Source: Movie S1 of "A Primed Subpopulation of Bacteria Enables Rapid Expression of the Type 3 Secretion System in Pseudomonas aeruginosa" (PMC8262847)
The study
The authors use fluorescent reporters and single-cell lineage tracking to follow T3SS gene expression in genetically identical bacteria given a uniform activating signal.

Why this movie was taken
It belongs to the first time-lapse experiments, which follow single founder cells and their descendants. Wild-type strain PA14 carries PexoT-sfGFP, a chromosomal reporter in which the promoter of the T3SS effector gene exoT drives green fluorescent protein; GFP signal reports T3SS gene transcription. Cells were moved from non-activating medium to agarose pads with activating medium (MinS + 10 mM NTA, a calcium chelator) at 37°C. Phase contrast shows the cells; GFP is shown in greyscale. Microcolonies the authors call ON, mixed and OFF are included, apparently as successive labelled clips (first frame "ON"-Phase, last "OFF"-GFP); the order in between is not stated. Frames are 15 min apart, for up to 6 to 8 h per colony. No clock or scale bar is visible in the frames supplied.

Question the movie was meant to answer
How does GFP reporter signal behave over time in single cells and their descendants, within and between microcolonies?

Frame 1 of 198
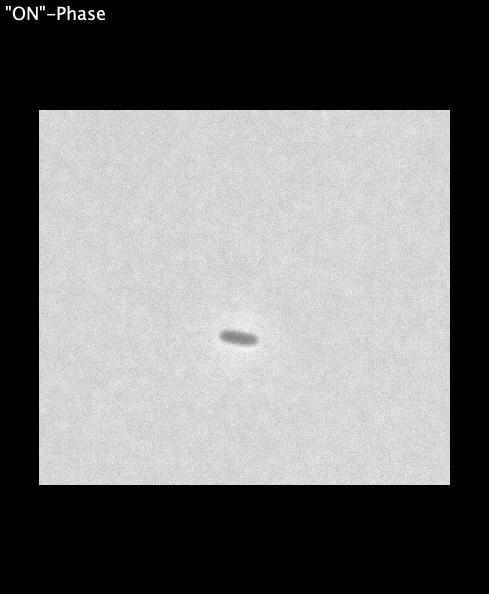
A single *Pseudomonas aeruginosa* cell is starting a lineage here, having just been moved from non-activating medium onto a pad where NTA chelates calcium. Its type 3 secretion system is a needle-like machine that injects effectors such as ExoT into host cells. From other work, transcription of the system is coupled to secretion: when the channel is closed, ExsE occupies ExsC, leaving ExsD free to hold back the activator ExsA. Low calcium opens the channel, ExsE leaves, ExsC captures ExsD, and the freed ExsA switches on T3SS promoters, including exoT and its own operon. That positive feedback could turn small differences in ExsA into distinct on and off states, so the experiment asks whether identical cells given the same signal respond alike, and whether descendants keep their founder's state.

The founder is one short, intact rod with no clear constriction at midcell, so it has not visibly begun to divide, and no neighbours lie in view, so the colony that forms here should be its own progeny. Phase contrast reports the cell body, not transcription; "ON" is the authors' label for this microcolony, and whether exoT is already active in this founder cannot be judged until the GFP clip.

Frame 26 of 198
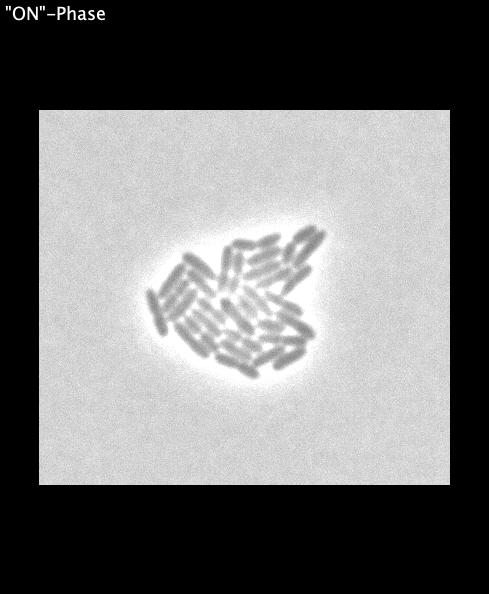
The founder has become a lineage of roughly 45 cells by repeated elongation and binary fission. It had two cells after about 1 h, four after 2 h and roughly 18 after just over 4 h, so the population doubles about every 65–70 min with no obvious long lag or arrest. The activating medium therefore supports sustained growth in this lineage, with no clear lysis. In other work T3SS expression carries a growth cost, but that needs comparison with the OFF colony.

Daughters slide beside one another and pack into a mostly single layer of aligned patches, while growth pressure, perhaps helped by pili or adhesion, probably pushes groups outward and opens notches. The paler interior cells are mainly a phase-halo effect, not a sign of T3SS state.

Five to six doublings would dilute stable sfGFP inherited from the founder over 30-fold, so strong signal late in the GFP clip would imply continuing exoT transcription in the descendants.

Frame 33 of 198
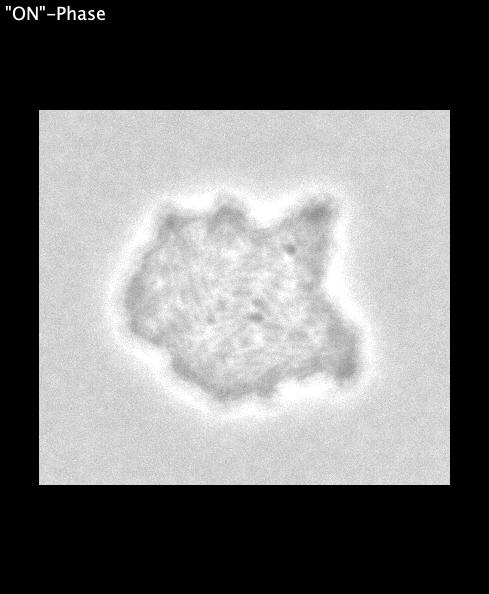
The ON lineage keeps growing through 8 h, and its patches fuse into a crowded microcolony. As cells elongate and divide, they fill the notch and gaps between patches. The last large interior gap closes by 8 h, while groups at the rim are pushed outward as lobes. The colony's footprint roughly doubles in 1 h 45 min, less than the near-threefold rise in cell number expected at the earlier doubling time. Tighter packing and cells climbing into a second layer probably account for some of this, since compressed rods buckle upward in other bacterial colonies; slower growth is also possible, and individual cells can no longer be counted to decide.

The vanishing outlines do not indicate lysis: the mass expands without collapsing, and even rim cells blur, which suggests focus loss as well as overlap. The few small dark bodies inside may be tilted or overlying cells. Late GFP may therefore partly reflect stacked or defocused cells, making the earlier, flatter stages better evidence for single-cell exoT expression.

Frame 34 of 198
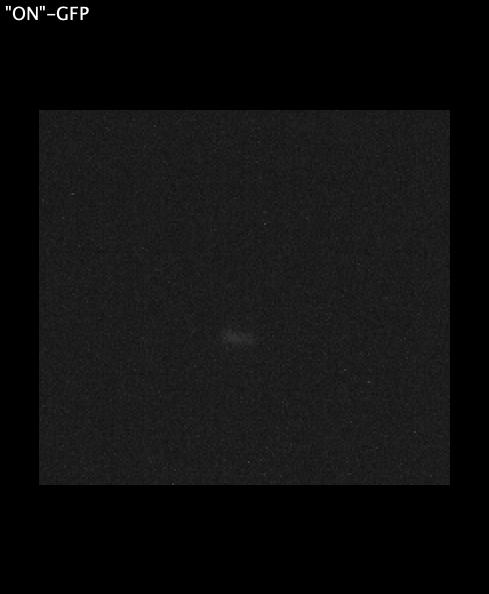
The movie returns to the start of the ON lineage, now reading exoT transcription, and the founder is only barely above background. Its faint signal fills a single rod-shaped patch, as expected for soluble sfGFP in the cytoplasm. The abrupt loss of the colony is a change of clip, not a biological event.

At this first time point the cell has had little time on low-calcium medium to make and mature sfGFP, so the glow is probably leaky PexoT activity carried over from non-activating medium, when ExsD should hold most ExsA in check. Activation that began during transfer, or autofluorescence from flavins or pyoverdine, could also explain it; the mixed and OFF founders are the useful comparison.

"ON" therefore does not mean strongly expressing at the outset. With a doubling time near 65–70 min, growth alone would halve this stable reporter each generation, so any brightening per cell would require synthesis faster than dilution.

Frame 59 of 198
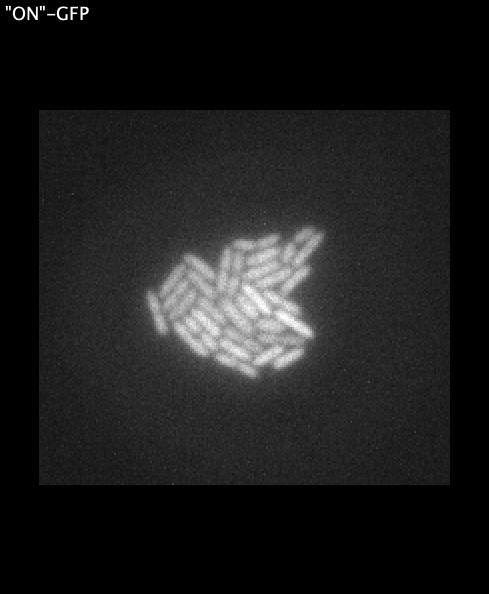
The ON founder's descendants are all transcribing exoT, and they build up sfGFP faster than growth dilutes it. The signal is still faint at two cells (1 h), clear in all four at 2 h, and climbs through every later generation to about 45 cells at just over 6 h. Inherited reporter would have been diluted over 30-fold by then, so this is new synthesis.

The rise is graded, and no cell stays dark, so the active state is shared across the lineage. At a constant synthesis rate, signal per cell should be near its plateau after about five doublings, yet the steepest gain comes last. Promoter output is therefore probably still rising, perhaps through ExsA positive feedback; slower dilution or neighbours' glow could contribute, although rim cells brighten too.

Differences remain within the ON state: a few rods, including a long one at the edge, outshine their neighbours, through noisy expression, delayed division or overlap.

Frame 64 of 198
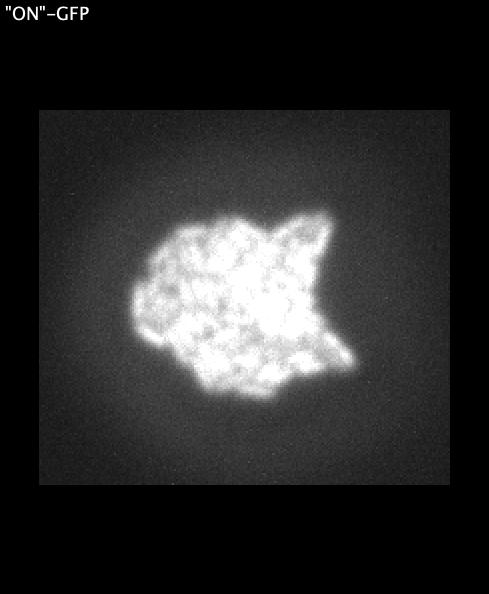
The ON lineage drives exoT transcription still harder through roughly one more doubling time, with no dark cells or loss of signal visible by about 7.5 h. Growth alone would have about halved inherited sfGFP per cell, yet rods at the thin rim, including those in the outermost lobes, clearly brighten. This supports still-rising promoter output, fitting ExsA feedback, though maturation of recently made sfGFP could add to it. Meanwhile rods keep dividing, fill notches and nearly double the colony's footprint, so strong T3SS transcription has not stopped growth.

The variation is patchy: the area around the earlier brightest rods stays strongest, while the group on the opposite flank remains dimmer, though on. Sisters share cytoplasm and probably ExsA at division, so kinship could explain this; stacking could too.

By the end, overlap, defocus and display saturation merge the interior, so its final brightness cannot be read as expression per cell, and a plateau there would be hidden.

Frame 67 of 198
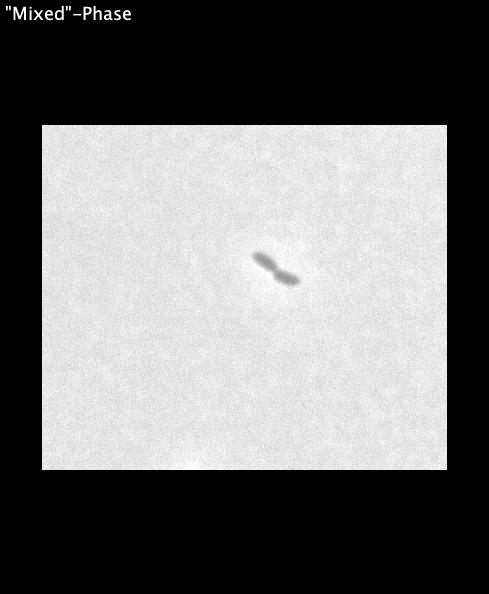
The ON lineage reaches the end of its 8 h record with exoT transcription still on in every region that can be resolved. The rim lobes stay bright and no dark sector appears, although the saturated interior could hide dimmer cells.

A second clone, the authors' mixed microcolony, now starts from a founder at the end of division. Two short rods of similar length lie pole to pole, with a deep constriction and slight bend between them, so they are almost certainly sisters and the colony should be clonal. Phase contrast cannot show whether septation has already separated their cytoplasms. If it has, each sister may be setting its own ExsA level, since chance partitioning and expression noise could push one across the feedback threshold and not the other. Divergence could equally arise later. The GFP clip can test this: an early choice should split the colony along the two sister branches, a later one within them.

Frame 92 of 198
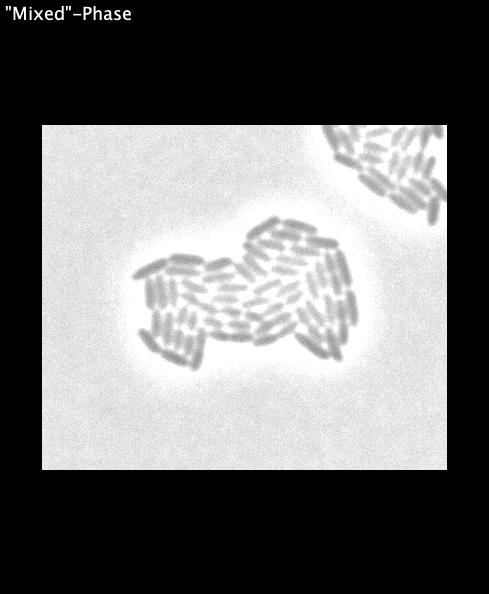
The mixed lineage grows from two cells to nearly 70 in 6.25 h, without visible lysis or a stalled branch. Its footprint expands about 34-fold, almost exactly as in the ON lineage over the same time, for a doubling about every 70-75 min; its larger size mostly reflects a founding pair already about a third bigger than the ON founder. Phase contrast shows no obvious growth penalty separating two classes of cell, though modest differences would be hard to see.

By 45 min to 1 h the sisters have folded from pole to pole into side-by-side rods, so they are now separate cells, each able to set its own ExsA level. Both elongate and divide almost together at about 1.25 h, forming two parallel pairs. Each end of this four-cell group therefore probably holds a descendant of both sisters, and later sliding and buckling shuffle them further. An early choice need not split the colony into two halves, as my last note implied; lineage tracking is needed.

A separate clone grows in from nearby but has not made contact, so its GFP must not be counted as this family's.

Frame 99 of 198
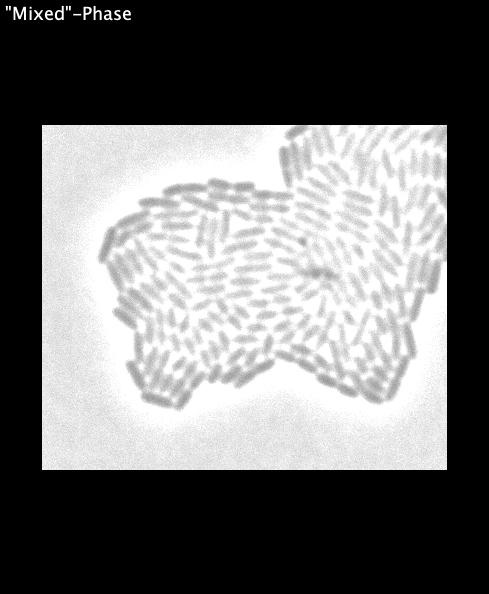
The mixed lineage loses its isolation as it fuses with the neighbouring clone. Growth in both groups closes the gap: rim rods meet at about 6.75 h, are joined by 7 h, and by 8 h cells pack continuously across a broad front, filling much of the cleft beside it. No ghost cells or thinning appear at the junction. That fits cells of one strain, which should share immunity to each other's contact-dependent toxins, although phase contrast could miss rare lysis.

Elsewhere the lineage keeps elongating and dividing, filling its upper notch while the lower one persists. Pressure from two expanding groups probably now helps lift cells: small dark bodies appear inside near the junction, faint at 7.75 h and clear at 8 h, likely tilted or overlying rods beginning a second layer. In colliding E. coli colonies under agarose, the second layer often starts at the contact point too (PMC4208374). Most outlines here stay sharp, so unlike the ON colony at this age the family is still almost entirely one layer.

For exoT, the cleanest test of ON and OFF states within this family is therefore before contact. Afterwards, a bright or dark sector near the seam could belong to the other founder's descendants, so identity must come from tracking rather than position.

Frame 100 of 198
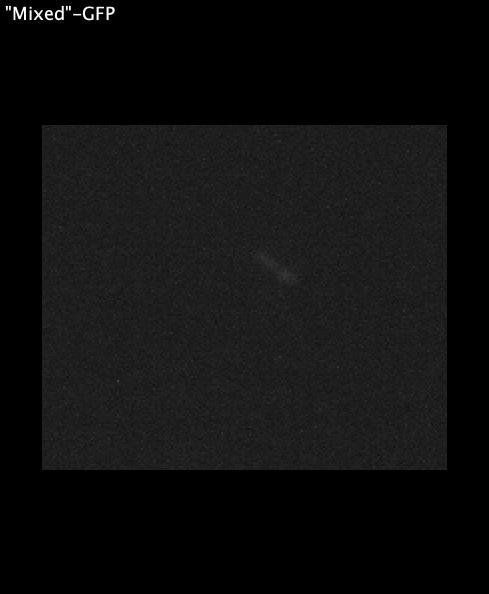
The mixed lineage returns to its two founding sisters, and neither is yet transcribing exoT strongly: their shared rod-shaped glow barely clears background, much as in the ON founder. A similar starting glow in a clone with a different label supports leaky PexoT activity or autofluorescence over an early commitment to ON, though the clips may not share the same display scaling. It also suggests that initial reporter level is a weak predictor of fate, since the feedback variable, free ExsA, can differ before stable sfGFP shows it.

One sister looks slightly brighter than the other, but the difference is close to noise. Freely diffusing sfGFP should equalise until the septum closes, so a real difference would imply separate cytoplasms with different synthesis or unequal partitioning; tilt or focus could mimic it. If it is an early bias, that sister's signal should pull ahead over the next generation, despite growth dilution.

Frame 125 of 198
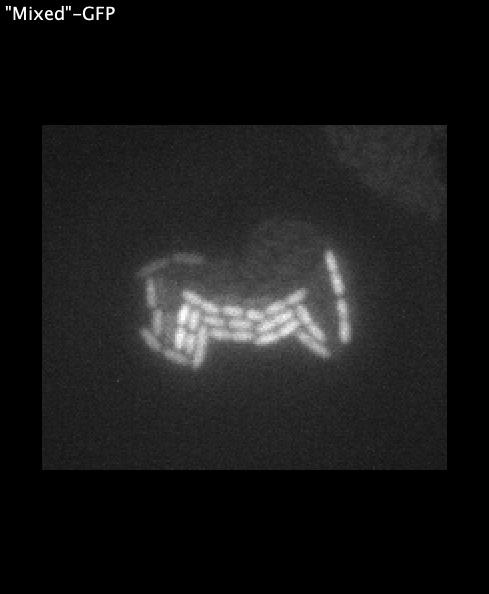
The mixed lineage splits into two transcriptional states along its first sister branches. The sisters are indistinguishable within noise at 1 h, but as each divides at 1.25 h one end-to-end pair pulls ahead, and by 2 h it transcribes exoT at nearly twice the signal of the parallel pair, which stays near its starting level. The active branch reaches sixteen cells by 5.25 h and about thirty by 6.25 h, brightening despite dilution.

The silent state is inherited for several generations but is not fixed. From about 5.25 h one cell at the end of the dim branch rises above its dark relatives; it divides by 5.75 h and both daughters keep brightening, forming a short curved row.

Since sisters share genotype and medium, a small difference in free ExsA around division probably sent one branch across the feedback threshold first. In other work some cells already make ExsA before any signal and respond immediately, while others acquire it later (PMC13251382), which could explain both timings. The states largely occupy contiguous territories, so shuffling was weaker than I suggested.

Other active-branch cells at that end are dimmer than the core, so output is graded within the active state. About 30 of nearly 70 cells are active, from equal halves at 2.25 h, which would fit a modest growth cost. The neighbouring clone is also dim, so the same medium doesn't dictate activation.

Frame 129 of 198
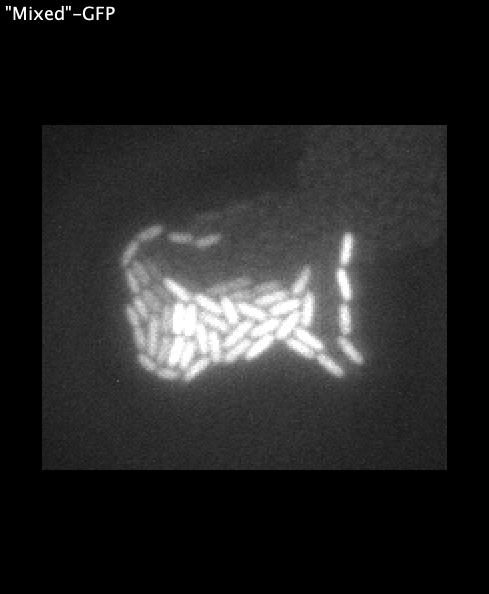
The two exoT states persist through a seventh hour, but more of the dim branch now activates. The active branch keeps transcribing: its core rods brighten towards display saturation while growing and dividing. In the detached four-cell chain, the two adjacent rods at one end outshine the other two, which fits relatives sharing similar ExsA levels.

The curved row that switched late becomes four cells by 7 h and brightens despite division, so its new synthesis outpaces dilution. Rods barely visible beside it at 6.25 h also emerge. Many of these apparently descend from the sister of the cell that founded the row, the two having separated at about 4.5 h, so readiness to activate may have been shared by close kin before any sfGFP showed. Fainter rods appear along the active block's inner edge and, from about 6.75 h, at the dim territory's outer rim. These could be further late switchers with ExsA still building, or cells with weak, stable output; scattered light could explain rods touching bright neighbours, but less easily those at the far rim.

Most of the dim branch remains near background even as it meets the equally dim neighbouring clone, so contact triggers no visible activation within about half an hour.

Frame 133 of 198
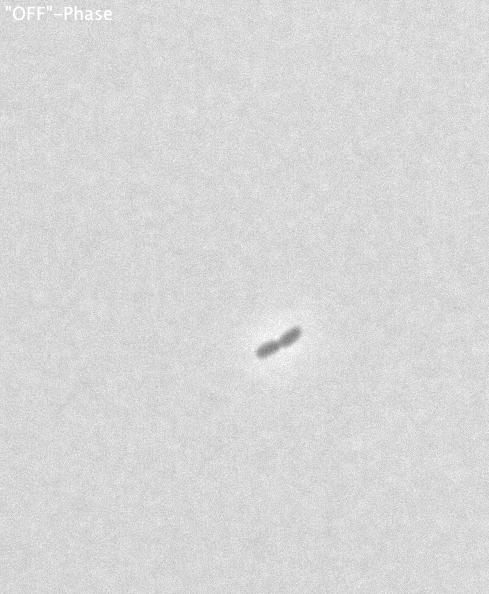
The mixed lineage ends its 8 h record with both exoT states still present. In the detached active chain, four cells become eight and brighten despite division, so synthesis is still outpacing dilution where stacking cannot explain the signal. The block's core saturates the display, hiding any plateau.

The late cells keep rising. Rods on the block's inner edge brighten clearly, consistent with ExsA still building though neighbours' glow contributes. Those at the far rim remain much fainter, yet they too pull steadily further above the surrounding territory while dividing, which favours late activation over weak, fixed output. A faint rod also emerges between block and chain, perhaps another late activator. Activation in the dim branch therefore appears at several separate places. Most of that branch and the neighbouring clone remain dark after over an hour of contact, so no contagious activation is apparent, allowing for sfGFP maturation.

The OFF clone now starts, like the mixed one, as two short sisters joined by a deep constriction. Similar division stage therefore did not dictate fate, and their phase growth will show whether silence reflects poor viability or a healthy cell failing to cross the ExsA threshold.

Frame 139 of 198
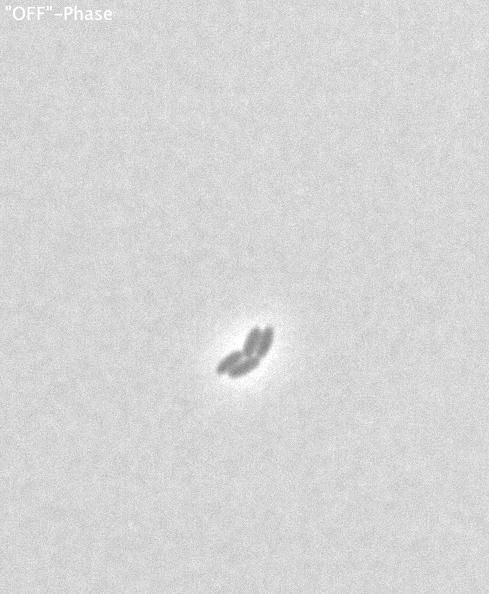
The OFF clone is growing and dividing on the activating medium, so its founders are viable and not held back by any obvious lag. Within 15 min the sisters separate and slide from pole to pole into side-by-side rods. Both then lengthen together, are constricted near midcell by 1 h, and form four cells by about 1.25 h. That pace is close to the ON and mixed lineages, arguing against early poor viability as the reason for the OFF label, though a small growth difference could not be seen over one generation.

By 1.5 h the four cells are longer and the two ends of the group pivot apart around the new division sites. Elongation pressure, with lateral adhesion, probably drives this bend. Each side-by-side pair therefore contains cousins, not sisters.

Early separation means each founding sister soon controls its own ExsA. If both branches prove dark, either each failed independently to cross the threshold, or both inherited a low-ExsA state from their mother; the GFP clip alone may not distinguish these.

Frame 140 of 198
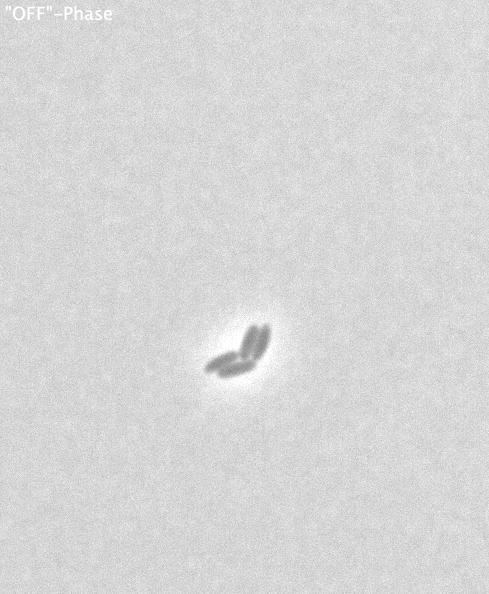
The four cells of the OFF clone are between divisions and growing. Each rod lengthens by roughly 15% in 15 min, about what a 65-70 min doubling predicts, and no new constriction is clear by 1.75 h. Both members of each side-by-side pair lengthen to a similar extent, so neither founding sister's branch is visibly lagging. Silence in either branch would therefore be hard to blame on stalled growth at this stage.

The bend between the two pairs sharpens a little as they extend, while cousins stay aligned along their sides and the new poles remain close at the hinge. Continued elongation against the pad with lateral adhesion still fits.

This is also the age at which the mixed lineage's branches were becoming distinguishable by GFP, between 1 and 2 h. Phase contrast cannot show whether these cells are making a similar choice, but they are growing normally through the same window.

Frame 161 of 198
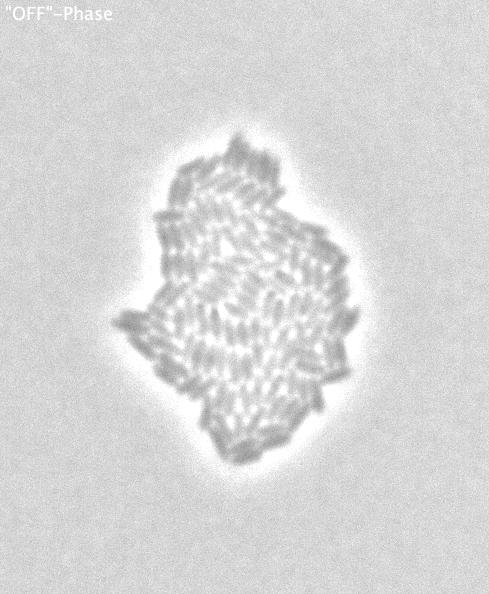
The OFF lineage grows vigorously on the activating medium, so poor viability cannot explain its label. Its four cells become eight by 2.5 h, sixteen by 3.5 h and roughly thirty by 4.5 h, with about 80 by 6 h and well over 100 by 7 h. That is a doubling about every 65-70 min, and it slightly outpaces the other two lineages: its footprint expands about 47-fold by 6.25 h, against 33- to 34-fold for the ON and mixed clones, and from a founding pair the size of the mixed one it has roughly 90 cells rather than nearly 70. No stalled branch or lysis is clear. The direction fits a growth cost of making the T3SS, reported in other work (PMC13251382), but with one colony of each kind, founder condition or local pad differences could also explain it.

The V-shaped family fills in as rods divide and rotate, becoming a mostly single-layered colony by 5-6 h. A rod crossing its neighbours at 6 h hints at local overlap. By 7 h many cells look shorter, perhaps from recent divisions or from crowding, though softer focus contributes.

Because cousins shared each early pair, an active branch would not necessarily form one sector. Unlike the mixed clone, this one remains isolated, so its GFP signal will be easier to attribute.

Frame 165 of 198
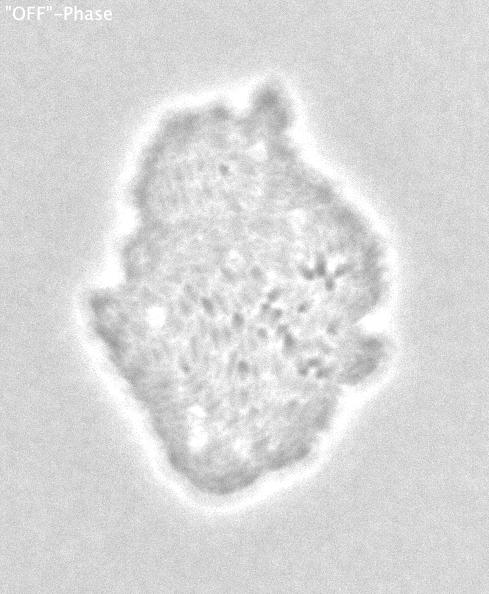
The OFF lineage keeps growing to the end of its 8 h record and begins to build upward as well as outward. Its footprint expands about 1.6-fold in the last hour, a little less than the roughly 1.85-fold rise in cell number expected at the earlier doubling time. Layering and tighter packing could account for the shortfall, though slightly slower growth can't be excluded. Small dark bodies appear sparsely by 7.5 h and multiply through the interior by 8 h, some in clusters. They are probably rods tilted or squeezed upright where neighbours confine them. Interior outlines fade through overlap and defocus rather than lysis, since the mass expands without collapsing; small gaps open and close as groups shift.

All three lineages show such bodies, so crowding explains them better than T3SS state. For the coming GFP clip, stacked cells would add their background glow, so slight late brightening of the centre need not mean exoT activation, whereas continued darkness there would be strong evidence of silence.

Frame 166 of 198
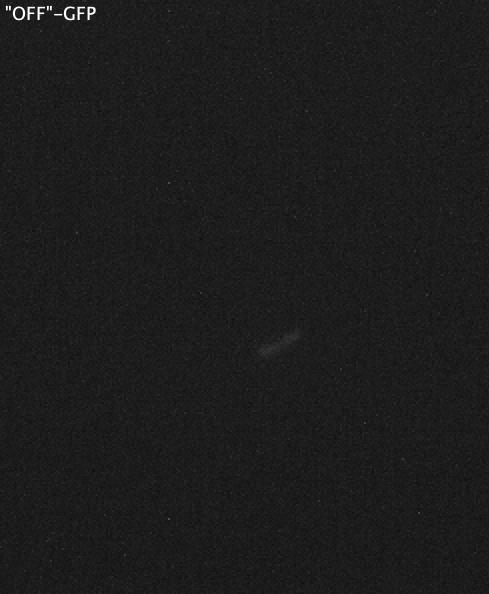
The OFF founders return to their starting point, and as two still-joined sisters they glow just above background, not clearly darker than the ON or mixed founders. All three lineages therefore show a faint starting signal whatever their later label, which weakens my suggestion that the ON founder's glow marked activation begun during transfer. Shared leaky PexoT activity or autofluorescence is likelier, although unequal display scaling could hide modest differences. The state that separates these founders, perhaps free ExsA or the readiness of secretion channels to export ExsE, is not readable from their sfGFP yet.

Neither sister clearly outshines the other, so there is no sign of early bias between the branches.

The coming generations can help identify the glow: sfGFP inherited without further synthesis should halve per cell at each doubling, whereas steady leak or autofluorescence should hold a faint level. A sustained rise would instead mean activation.

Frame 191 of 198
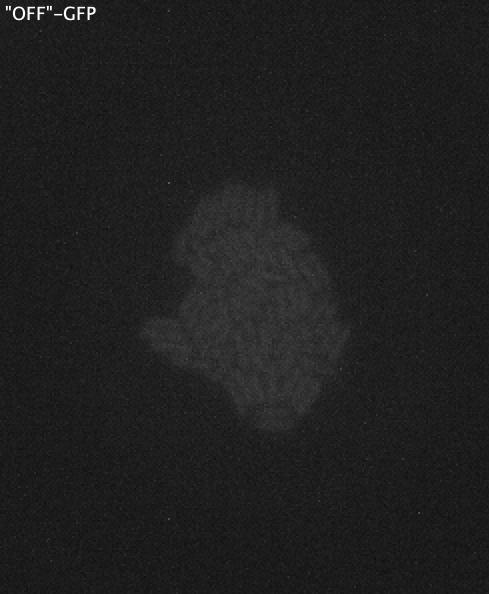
Every resolvable descendant of the OFF founders keeps exoT transcription near its starting level for 6.25 h, as two cells become a colony of roughly 80-100. No rod or branch stands out, even at the thin rim, where stacking could not hide an active cell, so silence is inherited for more than five generations in healthy, dividing cells.

The faint glow per rod persists, though inherited sfGFP alone would have been diluted about 40-fold. It must be renewed, by leaky PexoT activity, autofluorescence or both, which corrects my suggestion that the ON founder's similar glow was mainly carried over. Packed cells end slightly brighter than the founders, but the change is small and fairly uniform; neighbours' light, pyoverdine or weak leak could explain it better than ExsA feedback.

Because both sister branches stay dark, they probably inherited a low-ExsA state from their mother, though two independent failures to cross the threshold remain possible.

